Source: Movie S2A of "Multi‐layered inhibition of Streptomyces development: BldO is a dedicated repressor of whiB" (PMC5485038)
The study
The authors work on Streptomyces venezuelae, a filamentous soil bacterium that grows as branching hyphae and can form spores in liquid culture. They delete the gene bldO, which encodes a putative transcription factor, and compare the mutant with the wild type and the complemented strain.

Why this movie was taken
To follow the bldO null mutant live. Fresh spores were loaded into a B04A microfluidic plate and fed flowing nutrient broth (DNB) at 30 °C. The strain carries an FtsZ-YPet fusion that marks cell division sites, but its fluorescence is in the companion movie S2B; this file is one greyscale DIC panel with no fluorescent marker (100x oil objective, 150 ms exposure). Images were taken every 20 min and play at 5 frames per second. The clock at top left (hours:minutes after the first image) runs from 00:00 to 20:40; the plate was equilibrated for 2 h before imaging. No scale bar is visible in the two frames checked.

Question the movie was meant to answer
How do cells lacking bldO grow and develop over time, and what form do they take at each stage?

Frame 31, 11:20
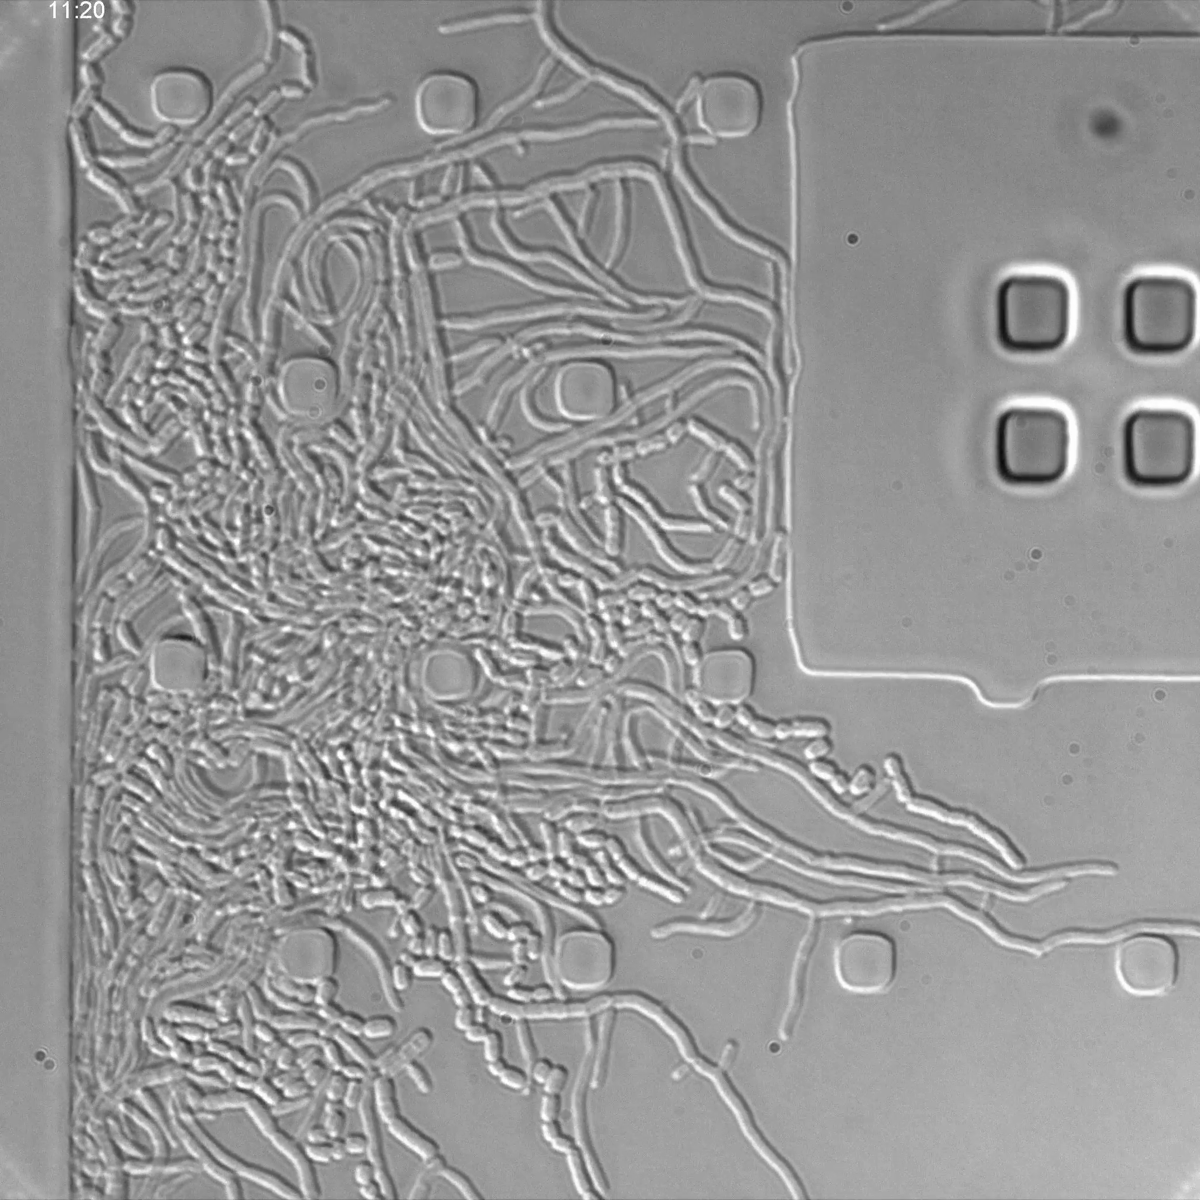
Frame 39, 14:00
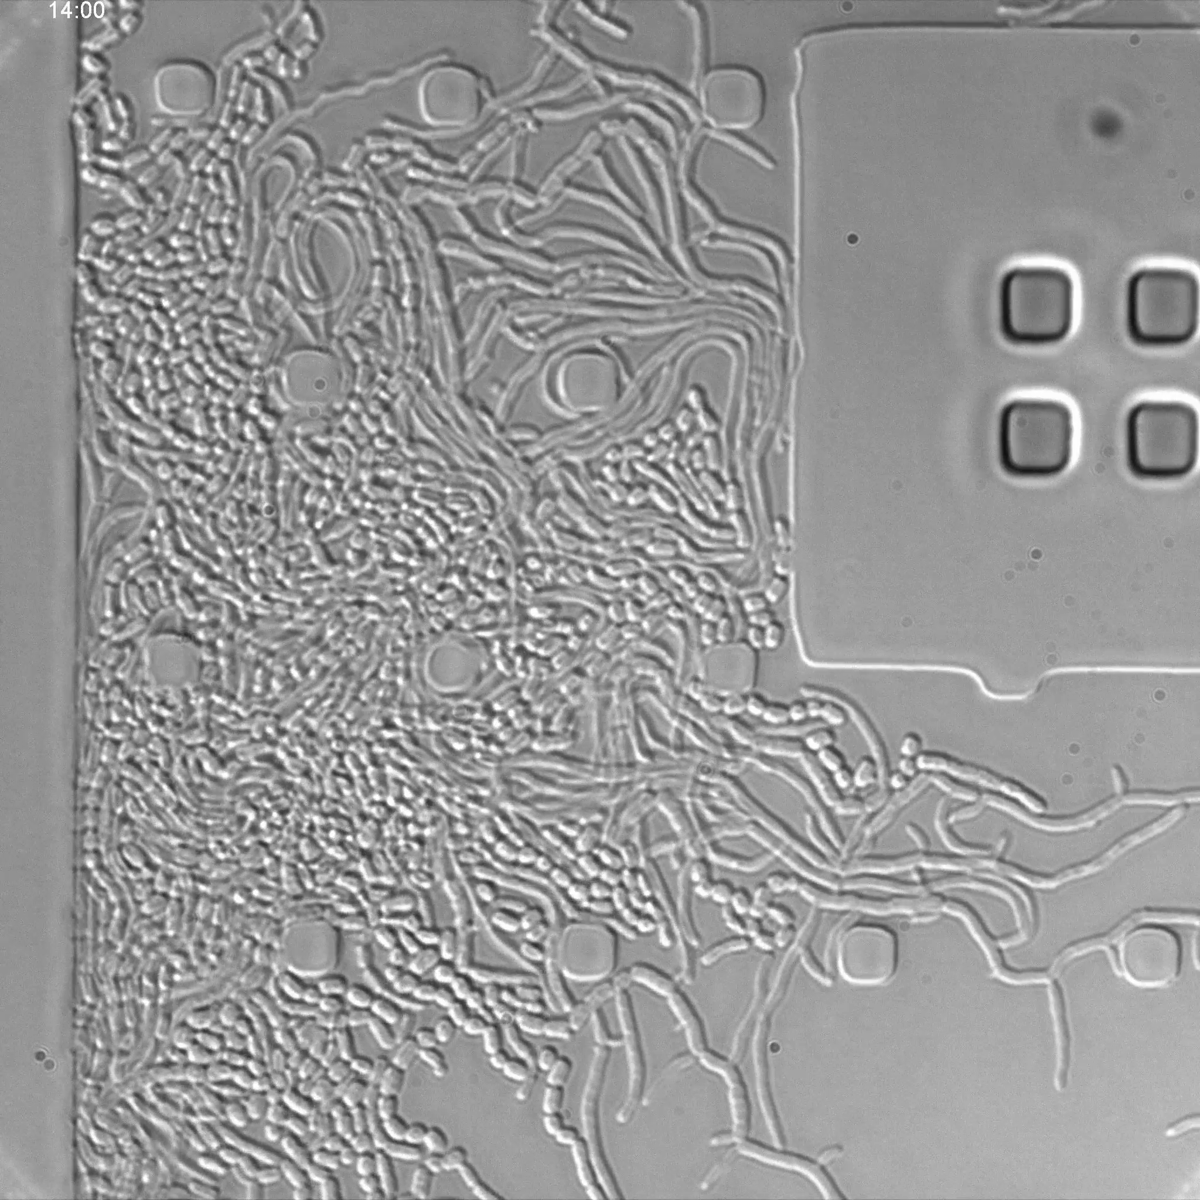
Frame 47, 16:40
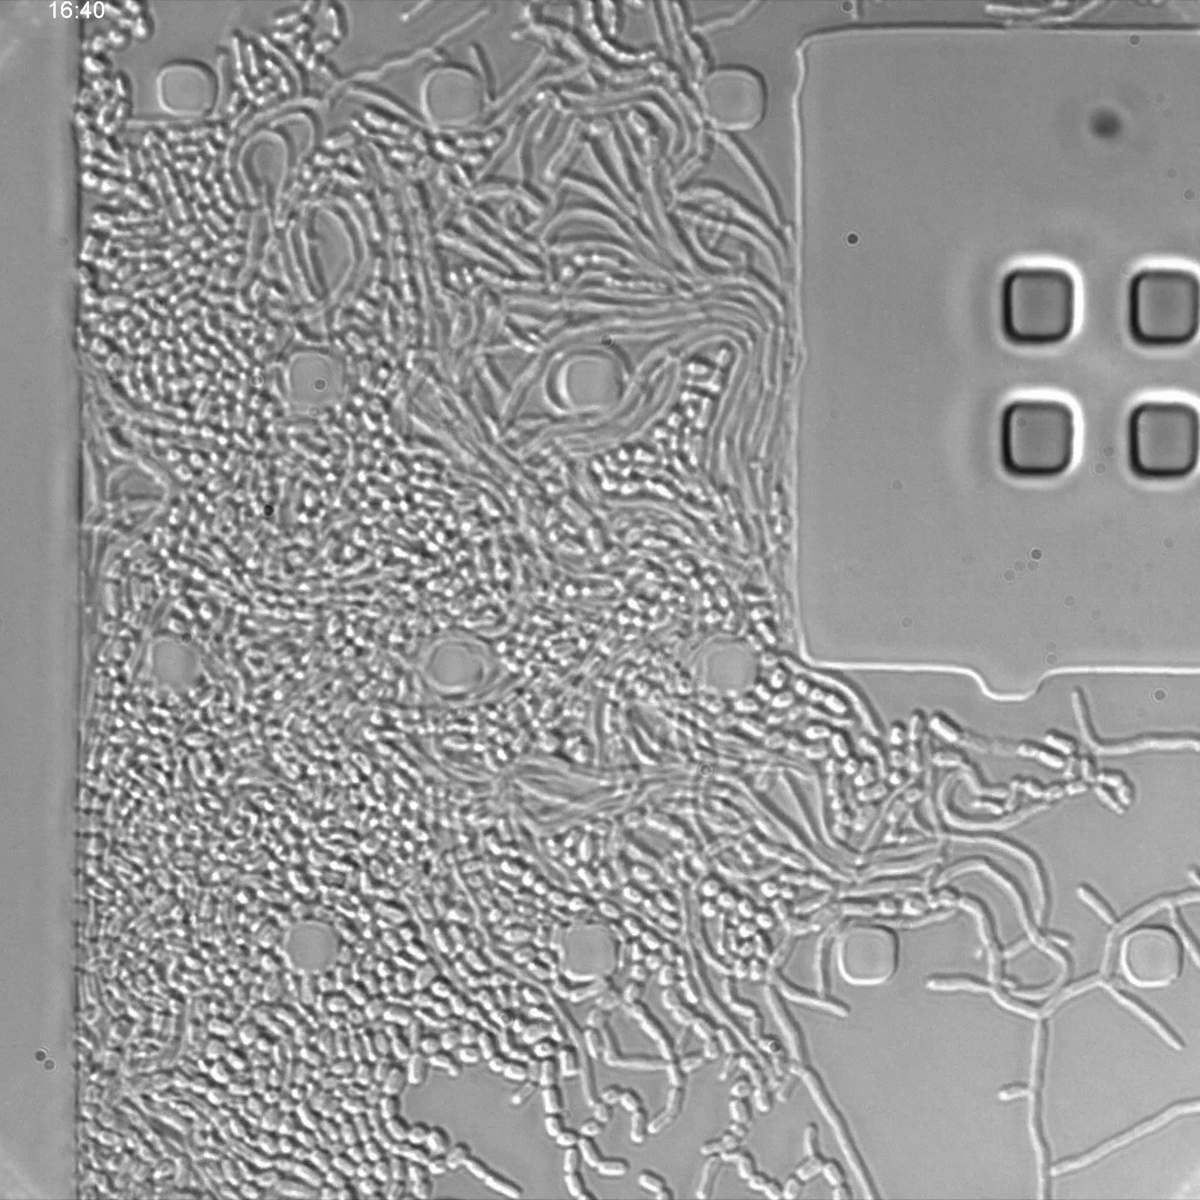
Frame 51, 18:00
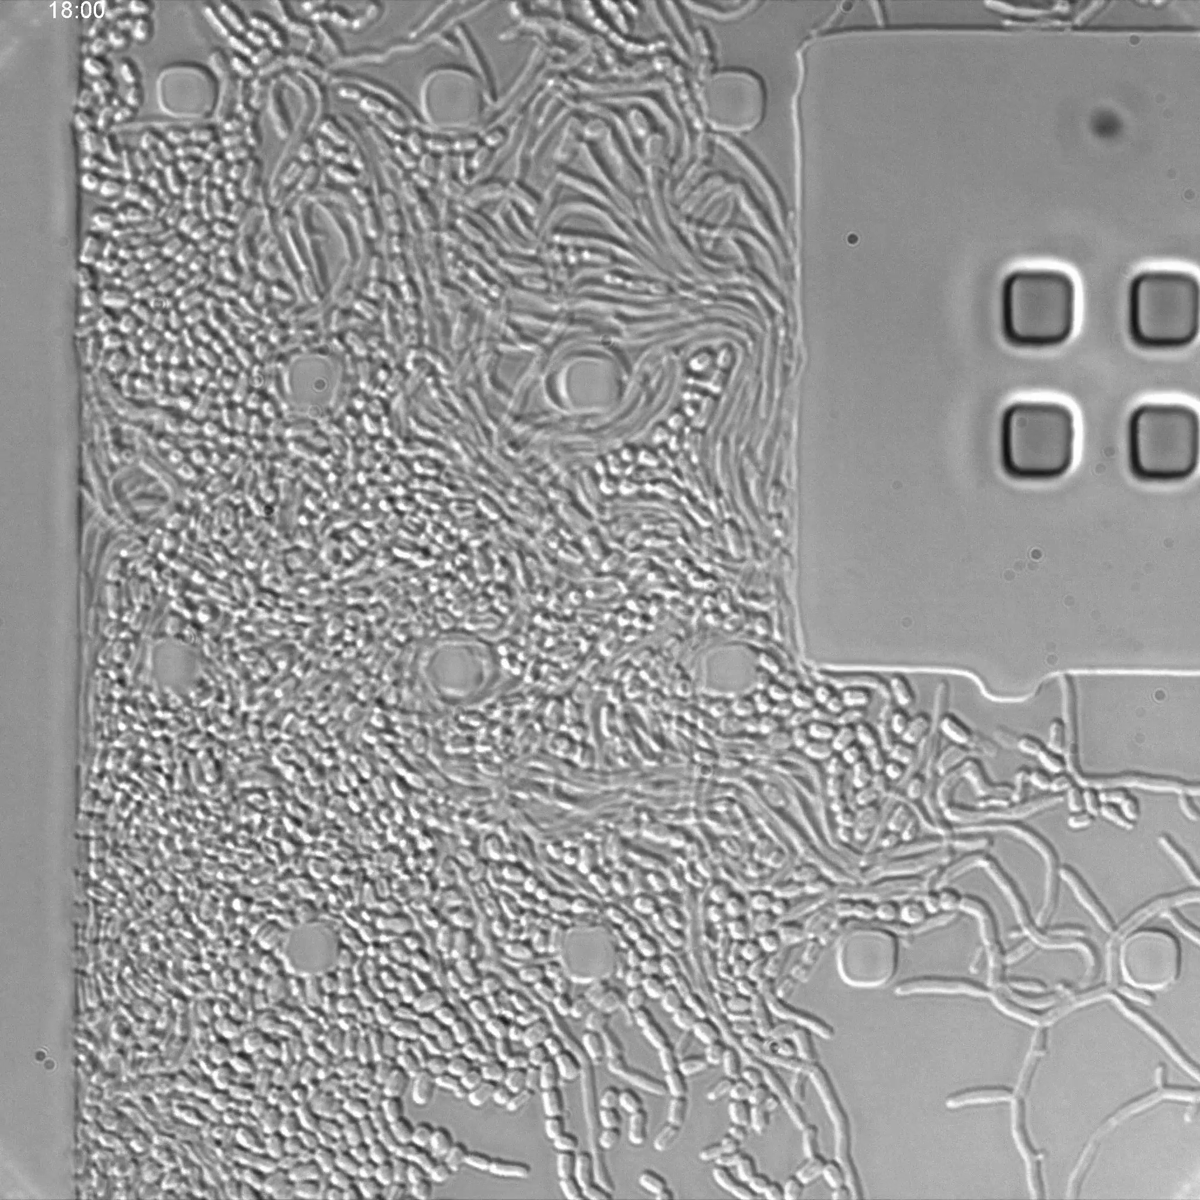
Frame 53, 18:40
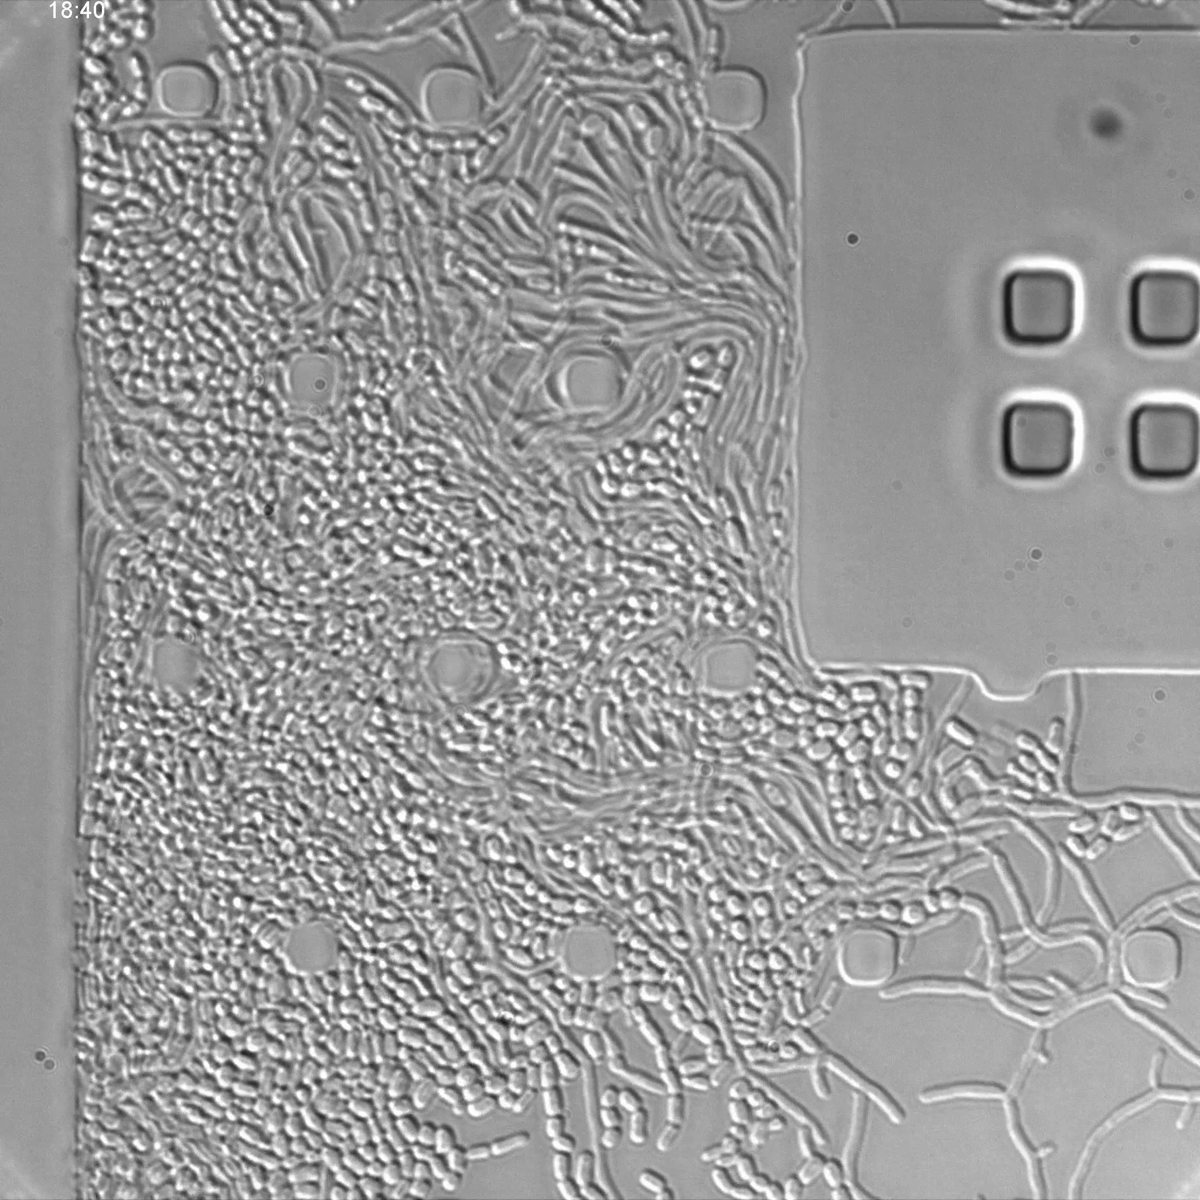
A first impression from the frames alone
Hyphae born hours apart may fragment at a similar age. Seen: the long hypha beneath the inner chamber starts as a side branch around 04:20 to 05:20, kinks near 09:40 and then breaks up. A later branch in the same area lengthens from about 12:20, bends sharply by 17:00 and is short cells by 18:40. Both go from branch to kinked hypha in roughly 4.5 to 5.5 h despite different colony ages. Inference: without BldO, each hypha or compartment may run its own timer, for example slow accumulation of WhiB after a branch forms. Two hyphae are only a hint, and the smooth wall bundle argues against a universal timer.

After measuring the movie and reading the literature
No shared age timer for hyphal break-up
Two bacterial filaments born seven hours apart did each start breaking up about six hours after they appeared, but two neighbours born at the same time as the first took over nine and eleven hours and a branch born soon after the second never broke into spores, so a fixed branch-age clock does not fit this colony.

The first reader saw two bldO-mutant hyphae, born hours apart, each go from branch to kinked chain in about 5 h, and proposed a timer in each hypha, perhaps WhiB accumulation. No WhiB, WhiA or cross-wall signal exists in these movies, so mechanism is untested.

The two histories are real, with corrected times. H1, below the inner chamber, is out by 04:00, has a Z-ladder by 08:20 and kinks at 09:20-09:40. L1 is clear at 11:00, not 12:20, and kinks at about 17:00: 5.5 and 6.0 h.

The regularity does not hold for the siblings I followed. H2, born in H1's frame and growing beside it, kinks after 11.2 h; H3 breaks distally in steps, first after about 9.3 h. R1, born at 11:40 soon after L1, makes no spore chain in 9 h, though its base fades and may have lysed. The FtsZ channel agrees: alike at 07:20, but at 09:00 H1 has mean 81 and a regular ladder while H2 has 21.

The wider statistic is not decisive. For six completed cases the interval SD is 3.0 h against 3.3 h for clock time; dropping H2 and H3 gives 1.1 against 3.75 h, which would favour a timer. Four of six intervals do lie between 3.5 and 6.0 h. A short score for branch S2 was withdrawn because its bend straightened.

One hypha hints at another unit. Proximal H3 ladders by 09:00 while the stretch past a bright ring is dim (84 vs 27.5), and its two young branches ladder with it. That is one hypha, the cross-wall is inferred, and H3's outward steps also fit a base-to-tip gradient.

With whiB driven constitutively, one neighbouring pair also diverges: one fragments at about 09:00, the other is dim and smooth to 19:00. Staggered ladders also appear in the complemented strain, unscored.

The source paper gives population timing only; Figure 3B shows the mixed field without comment. A published study already measured branch emergence to spore separation, 449±82 min in selected wild-type hyphae, with rings at tip arrest; SepX work describes near-synchronous ladders in a tip compartment.

Verdict: the pair is real, a general branch-age timer is not supported, and the residue is modest.

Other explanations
1. Branch-age timer. For: H1, L1, H5 and S1 at 3.5-6.0 h; wild-type sporogenic branches average 7.5 h to spore separation. Against: H2 and H3 (2 of 2 same-age siblings), R1. A timer in only some branches is possible. About 10%.

2. WhiB accumulating after a branch forms. Untested: no WhiB signal. In the strain driving whiB constitutively, 1 neighbouring pair still diverged: right hypha 81.0 vs left 24.8 at 08:20, right fragmenting about 09:00, left smooth to 19:00. The left hypha emerges somewhat later (out by 03:20 vs 02:00-02:40), far less than the 10 h divergence. Uneven WhiB/WhiA activity is not excluded. About 10% as the main cause.

3. Base-to-tip or local wall-age gradient. For: H3 steps outward; ladders start near the centre. Against: H1 laddered along its whole visible length at once, beside dim H2 at the same distance. About 25% as a main contributor.

4. Tip arrest decides. For: H1's tip stops about frames 23-25 as the ladder brightens, while outer tips of neighbours grow on; published coupling. Tips not tracked numerically. Compatible with the compartment reading; order of cause unknown.

5. Confinement hides kinks. Possible for wall hyphae in DIC; does not explain dim FtsZ in free H2. About 10%.

6. Misidentified hyphae across the gap. FtsZ paths match across frames 22-24. About 5%.

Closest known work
PMC4852455 (ParA/ParB, Open Biol 2016; sections opened): nearest. In S. venezuelae FtsZ-YPet, 35 selected sporogenic hyphae extend 299±61 min from branch emergence, Z-rings appear at growth cessation (0±9 min) and spores separate 449±82 min after emergence. Same: an interval of hours from branch birth, measured only in hyphae that finished. Differs: bldO intact, endpoint spore separation instead of first kink.

PMC8748795 (SepX, Nat Commun 2022; passages opened): ladders form near synchronously in a wild-type tip compartment; without cross-walls they appear throughout the mycelium. Same: compartment as unit. Differs: no bldO mutant.

PMC6428758 (BldC, mBio 2019; passages opened): another precocious repressor mutant; no per-hypha ages in the passages read.

PMC5485038: source, opened.

Left as new: only that same-age neighbours diverge by hours in the bldO null (3 hyphae) and in one pair with constitutive whiB, and one hypha whose young branches laddered with it. The search was limited to open papers.

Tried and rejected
Interval-versus-clock SD: inconclusive (depends on H2 and H3); an earlier version using a wrong S2 score is withdrawn. H3 as a single 11.7 h event: withdrawn, it breaks in steps. Hypha swap across frames 22-23: unlikely on FtsZ paths. Repeated frames: none found. Wild type S1A: too coarse to score, its silence is not used. First S2A/S2B registration failed on a function argument and was redone. Not done: numeric tip tracking, blinded lineages, branch ages in S3B and most of S6.

